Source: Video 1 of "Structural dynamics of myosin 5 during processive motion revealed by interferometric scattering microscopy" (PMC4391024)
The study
The authors attach a small light-scattering label to one head of myosin 5a, a two-headed motor protein, and track it at high speed on actin to learn how the heads move. This is an in vitro assay with purified proteins (mouse myosin 5a fragment, rabbit muscle actin on coated glass); there are no cells.

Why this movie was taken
It is the raw recording behind the paper's first example trajectory. A 20 nm gold particle is fixed to the N-terminus of one head, with 10 µM ATP. Imaging is label-free interferometric scattering (iSCAT, 445 nm light, greyscale); the gold label's contrast also depends on its height above the glass. Both panels show the same field: left, after flat-field correction only; right, after also subtracting a static background averaged from 100 frames before the particle bound, which removes constant features such as actin and glass roughness. 1000 frames/s, 1.3 s in total; each panel is 1.30 × 1.30 µm (31.8 nm per pixel). No clock or scale bar is printed.

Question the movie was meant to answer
How does the position of the labelled head change over time, along and across the actin filament?

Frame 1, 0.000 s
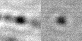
Myosin 5a is a two-headed motor that walks hand over hand toward the barbed end of actin. Each head binds actin and hydrolyses ATP, and joins its partner through a long, calmodulin-stiffened lever arm. From other work, ATP binding releases the trailing head, the bound leading head's lever swings forward, and the freed head searches by diffusion for a site ahead. The molecule advances about 36 nm, so a labelled head moves about 72 nm, then stays put while its partner steps. At 10 µM ATP, waiting for ATP should hold heads on actin for roughly 100 ms per molecular step, leaving time for several steps in this record. The gold on one head's N-terminus should reveal where that head goes while detached, along and across the filament.

Here the labelled motor sits on an actin filament, seen before background subtraction as a patchy dark line on both sides of the gold. Only the gold remains after subtraction, confirming that it arrived after the background was recorded. Its compact, strong signal suggests a head held on actin during this millisecond, but a brief detached state could look similar. One frame cannot show whether this head leads or trails, or which way the motor walks.

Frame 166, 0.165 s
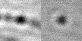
The labelled head stays bound at one site on actin for this whole interval. The gold scatters by only about 4 nm along the filament and 6-7 nm across it, with no trend, far below the roughly 72 nm expected for a completed step. This strengthens the earlier reading of a bound head: a detached, searching head would probably have moved off this site in at least some of these frames. A brief excursion that returned to the same site between them could still have been missed.

A hold of 165 ms or more is plausible at 10 µM ATP. Between its own steps, the labelled head must outlast one step by its partner, so its dwell should span two waits. Rates from other work put ADP release near 80 ms and ATP binding near 110 ms at this concentration (PMC3572133), so a full dwell of 0.2-0.4 s would be ordinary. The unlabelled partner may therefore have swung past already, unseen, turning this head from leading to trailing. The gold's contrast flickers around a steady level here, so it reveals no such switch, and the walking direction remains unknown.

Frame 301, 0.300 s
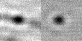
The labelled head has taken what is probably its first step of the record, and it travelled beside the filament on the way. It holds its site through about 0.291 s. At 0.294 and 0.297 s the gold lies roughly 25-45 nm ahead and 25-40 nm to one side of the actin line, four to six times the scatter during the hold. By 0.300 s it is back on the line, about 75-80 nm beyond its first site, toward the nearby compact actin patch. ATP has probably released this head, the partner's lever swing has carried it to a place beside actin, and it has reached its next site after some 6-9 ms. A hold near 290 ms followed by so brief a passage fits slow nucleotide exchange and fast movement.

Forward steps dominate in other work, so the barbed end probably lies in this direction. During the hold, near 0.19 s, the gold's contrast fell by about 16% and stayed low, without a clear change of position. The partner may have stepped past then, tilting this head into the trailing state, but contrast alone is weak evidence.

The gold is much darker at 0.300 s, perhaps because the head sits at another height. A hold at this position would confirm rebinding.

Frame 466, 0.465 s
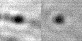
The labelled head has rebound to actin at its new site, settling the doubt left at 0.300 s. The gold stays there through 0.465 s, with no displacement along or across the filament beyond about 2 nm in its average position. In other work, gold-labelled heads take on the order of tens of milliseconds to rebind (PMC7054003), so a steady 165 ms hold argues for attachment. It also supports reading the earlier jump as one completed forward step.

Having just landed, this head should have been the leading one, held under strain by its partner. Near 0.366 s the gold's contrast drops by about 12% within a few milliseconds and remains lower for the rest of the interval. Because the head does not leave its site, the gold has probably tilted to a slightly different height. In other work, the gold shifts slightly when the unlabelled head strides past (PMC10990141), so the partner probably stepped here, about 65 ms after the labelled head landed, and left it trailing. A lasting drop also occurred during the first hold, which fits one partner step per hold. No clear position shift accompanies either drop, so the timing is a reasonable guess, not a direct sighting of the partner.

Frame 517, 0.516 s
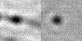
The labelled head has probably been released for its second step. It holds its site through 0.513 s, then in the next 3 ms the gold moves about 68 nm farther along the filament, again toward the compact actin patch. The repeated direction strengthens the reading of processive walking toward the barbed end.

The head held its site for about 213 ms. If the contrast drop at 0.366 s marks the partner's step, the labelled head then spent about 150 ms as the trailing head, the time needed to lose ADP and bind ATP before letting go. Only a trailing head is carried forward by the partner's lever swing, so the order fits hand-over-hand walking.

The displacement took 3 ms or less, so nucleotide exchange, not movement, sets the pace here. At 0.516 s the gold also lies about 19 nm to one side of the filament, three times its scatter during the hold and on the same side as in the first step. The head is therefore more likely still detached beside actin than landed, although one frame cannot exclude chance. Whether it has rebound will show in whether it stays.

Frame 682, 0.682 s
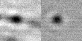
The labelled head spends about 24 ms detached beside the filament before it completes its second step. From 0.516 to 0.537 s the gold lies 19-41 nm, on average 30 nm, to the same side as in the first step. It moves back and forth between about 25 and 70 nm ahead of its old site. A head bound to one actin site would not wander like this, so its partner is probably holding the motor on actin while the free head fluctuates around a preferred position. It does not spread evenly to both sides, which argues against wholly free rotation at the joint between the lever arms.

By 0.540 s the head has landed. The gold returns to the filament line about 72 nm beyond its previous site, grows slightly darker, and stays through 0.682 s. As after the first step, a hold this long points to attachment.

The head has now been bound for about 140 ms. Near 0.678 s the gold's contrast begins to fall, much as it did during the first two holds. This could mark the trailing partner stepping past, but only the last few milliseconds show it, so whether it lasts is still open.

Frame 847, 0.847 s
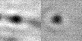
The labelled head stays bound at its second new site throughout this interval, but it has probably changed from leading to trailing. The contrast drop that began near 0.678 s lasts: the gold is about 8% fainter than earlier in this hold. Its average position has also moved about 4 nm back along the filament and about 5 nm across it, while the fixed features on the glass shift by less than 1 nm. These changes are smaller than the scatter of single frames but clear on average. In other work, the gold on a bound head shifts slightly as the unlabelled head strides past, because the labelled head's geometry changes (PMC10990141). The partner has therefore probably moved ahead, without being seen.

The head has now been held for about 307 ms, longer than its previous dwell of 213 ms. This needs no stall or obstacle. The first 138 ms of it would be the wait for the partner's step. The 170 ms or so since would be the labelled head's own wait as the trailing head, to release ADP and then bind ATP. Each wait is random, so a pair will sometimes run this long. The steady hold also argues against the motor having detached or slid along actin.

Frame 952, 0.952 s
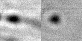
The labelled head has taken its third step, again by way of a detached position beside the filament. It holds its site through 0.933 s. From 0.936 to 0.948 s the gold lies 17-38 nm, on average 27 nm, to the same side as in the two earlier steps and 25-50 nm ahead of its old site. By 0.951 s it is back on the filament line, about 69 nm farther on, toward the compact actin patch. Three similar displacements in one direction are strong support for processive, hand-over-hand walking, and the detached head has been held to the same side each time.

This ends the longest hold between steps so far, about 393 ms, not quite twice the previous one. If the change near 0.678 s marks the partner's step, about 255 ms of it came afterwards, while the labelled head waited as the trailing head to lose ADP and bind ATP. Chance alone can produce a wait this long, so the motor was delayed, not stalled.

The gold is fainter just after release, then darker than at any earlier site by 0.951 s. Its height probably changes between the detached and landed positions. A hold at the new site would confirm rebinding.

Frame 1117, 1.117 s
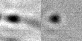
The labelled head has rebound at its third new site, so the jump completed at 0.951 s now reads as another full forward step. The gold stays there through 1.117 s, a hold of about 166 ms, with no change along the filament and no sign of a wide diffusive search.

The gold's darkness at 0.952 s largely persists, fading by only about 3%, so that frame probably already showed the head bound.

Three steps have carried this head about 215 nm in one direction without the motor leaving actin. The head should have landed as the leader. Near 1.065 s its average position moves about 10 nm across the filament, away from the side where it hovers when detached, and remains there. Fixed features on the glass move less than 3 nm meanwhile, so stage drift does not explain it. The partner may have stepped past then, turning this head into the trailing one. The evidence is weaker than in the earlier holds, because contrast barely changes and the move may spread over some tens of milliseconds. The present hold is still shorter than all the earlier ones.

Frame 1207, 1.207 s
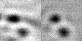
The labelled head stays bound at its third new site, so the motor makes no visible progress. The hold is now about 255 ms, slightly longer than the 213 ms at its first new site and well within the range expected for two random waits. If the small sideways shift near 1.065 s marked the partner's step, this head is now trailing and waiting to release ADP and bind ATP.

A second scatterer has meanwhile entered from solution. A bright spot appears at 1.192 s and a dark one at 1.207 s, some 250 nm apart, with almost nothing visible between, so they may be one particle at different heights or two. The dark one lies about 515 nm from the labelled head, off the visible actin. That is much too far for this motor's partner, which is tethered by the lever arms and carries no gold. It is probably free gold or another gold-labelled motor. The reversed contrast shows how strongly height sets the iSCAT signal, whereas the bound head's contrast stays nearly steady, consistent with a fixed height. Around 1.203-1.206 s the labelled gold appears about 7-17 nm off to the side away from the visitor. This is probably a bias from the visitor's rings and not a movement of the head. Whether the visitor sticks to the glass or diffuses away is open.

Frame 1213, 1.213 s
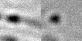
The second scatterer did not stick to the glass; it is diffusing freely in solution, which settles the question left at 1.207 s. It vanishes from its place by 1.209 s, and by 1.212 s a fainter, broader dark patch appears at the edge of the field, roughly 500 nm away. If this is the same particle, that distance in about 5 ms suits free 20 nm gold, expected to diffuse several hundred nanometres in that time. A bound motor could not wander so far. It could also be a different particle, and the blank moment may be a height where its contrast cancels rather than a true departure.

The labelled head, by contrast, stays bound at its third site, now held for about 261 ms. As the visitor's rings disappear, its apparent sideways position settles back to the value it had before they arrived, which supports an optical bias and not a movement of the head. No step by the labelled head is visible, and no new lasting shift points to one by its partner.

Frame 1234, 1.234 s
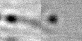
The labelled head has been released for its fourth step but has probably not landed. It holds its third site through 1.224 s, a hold of about 273 ms. By 1.227 s the gold is about 27 nm farther along the filament and lies 22-25 nm to one side of the line through its sites, the same side as in the first three steps. It stays there at 1.230 s. By 1.233 s it has reached about 66 nm ahead, toward the compact actin patch as before, but it is still about 17 nm to that side and its contrast is weaker than during the hold.

ATP has probably released this head, and the partner's lever swing has carried it to the same place beside actin that it occupied before each earlier landing. From there it reaches forward. A midway position on the way to a site is therefore a regular part of this motor's step. Its sideways offset and lack of a stable hold suggest that it is not a 36 nm step with a bound stop.

The visiting particle has nearly gone by then, and its rings earlier pushed the apparent position the other way, so they are an unlikely cause. On the earlier landings the gold returned close to the filament line, and at 1.233 s it has not.

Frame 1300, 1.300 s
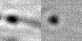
The labelled head has not settled at the forward position reached near 1.233 s; it stays detached beside the filament to the end of the record. From 1.236 s it is mostly 25-35 nm ahead of its third site and 20-35 nm to one side. That is the place it passed through in all three completed steps. It reaches about 50-65 nm ahead again near 1.242, 1.248, 1.278 and 1.290 s, each time for only a few milliseconds, and remains off the filament line while it does so. Its contrast is usually weaker during these reaches, probably because its height differs there.

The likeliest reading is a free head fluctuating about a preferred position while its bound partner keeps the motor on actin. It has now searched for at least 73 ms, against roughly 6-24 ms in the three completed steps. Other work finds rebinding times of tens of milliseconds for gold-labelled heads (PMC7054003), so this is long but could be chance. A poorly placed or blocked actin site, or weak contacts that fail to progress, would look similar.

A scatterer roughly 800 nm away near 1.287 s is gone within 3 ms, probably free gold, and is too far and too brief to explain the pattern. The record ends with three well-supported steps and a fourth unfinished.

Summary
Myosin 5a walks along actin by alternating its two heads. ATP releases the trailing head, the bound head's lever swings it forward, and the free head searches for a site ahead. This cycle is known from other work; the movie shows one head of it.

The labelled head held its first site until about 0.29 s, then landed at new sites at 0.300, 0.540 and 0.951 s, all in one direction. Holds at these sites lasted about 213, 393 and 273 ms. Between holds it was detached for roughly 6-9, 24 and 15 ms. ADP release and ATP binding, not movement, therefore probably set the pace.

In every step the detached head moved beside the filament, on the same side each time, before landing back on the line. It was released again by 1.227 s and was still there at 1.300 s, so the fourth step is unfinished.

The partner carries no gold, but small lasting changes in the labelled head near 0.19, 0.37, 0.68 and perhaps 1.07 s probably mark its steps, one per hold.

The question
Along the filament, the head advances in discrete jumps of about 76, 70 and 70 nm, roughly 215 nm in total, close to the expected 72 nm. Other work finds strides of varied length around this value (PMC10990141). While bound, the head scatters by only about 4 nm along the filament.

Across the filament, bound positions scatter by 5-7 nm. During each step the head sits on average 27-32 nm to one side and, on average, about 33-48 nm ahead of its old site. It never shows a comparable excursion to the other side. Sampling every 3 ms resolves this state, but the first passage rests on only two frames.

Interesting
1. *A one-sided detached state.* The head occupied the same place beside actin in all four releases, 40 sampled frames in total. The joint between the lever arms may prefer one angle, as modelling also suggests (PMC7054003), or the glass may block the other side. Very sure of the position, fairly sure that the head is detached. Repeat on suspended actin, and with filaments of known polarity, to see whether the side follows the motor or the surface.

2. *The unlabelled partner's steps may be readable.* Contrast fell by about 16, 12 and 8% within the first three holds and stayed low. The third drop came with shifts of about 4 nm back and 5 nm across. The fourth hold shows a 10 nm sideways shift instead. Another recording from the study shows similar small backward shifts, with contrast changes, within its later holds. Moderately confident for the third hold, less for the others. Label both heads and test whether the shifts coincide with the partner's strides.

3. *A long last search.* The head stayed detached for at least 73 ms, reaching forward several times without landing. Chance is likeliest; an unfavourable actin site or weak binding that fails to progress are alternatives. Low confidence, from one event. Compare search times across many steps, and vary phosphate to test whether weak binding is being reversed.

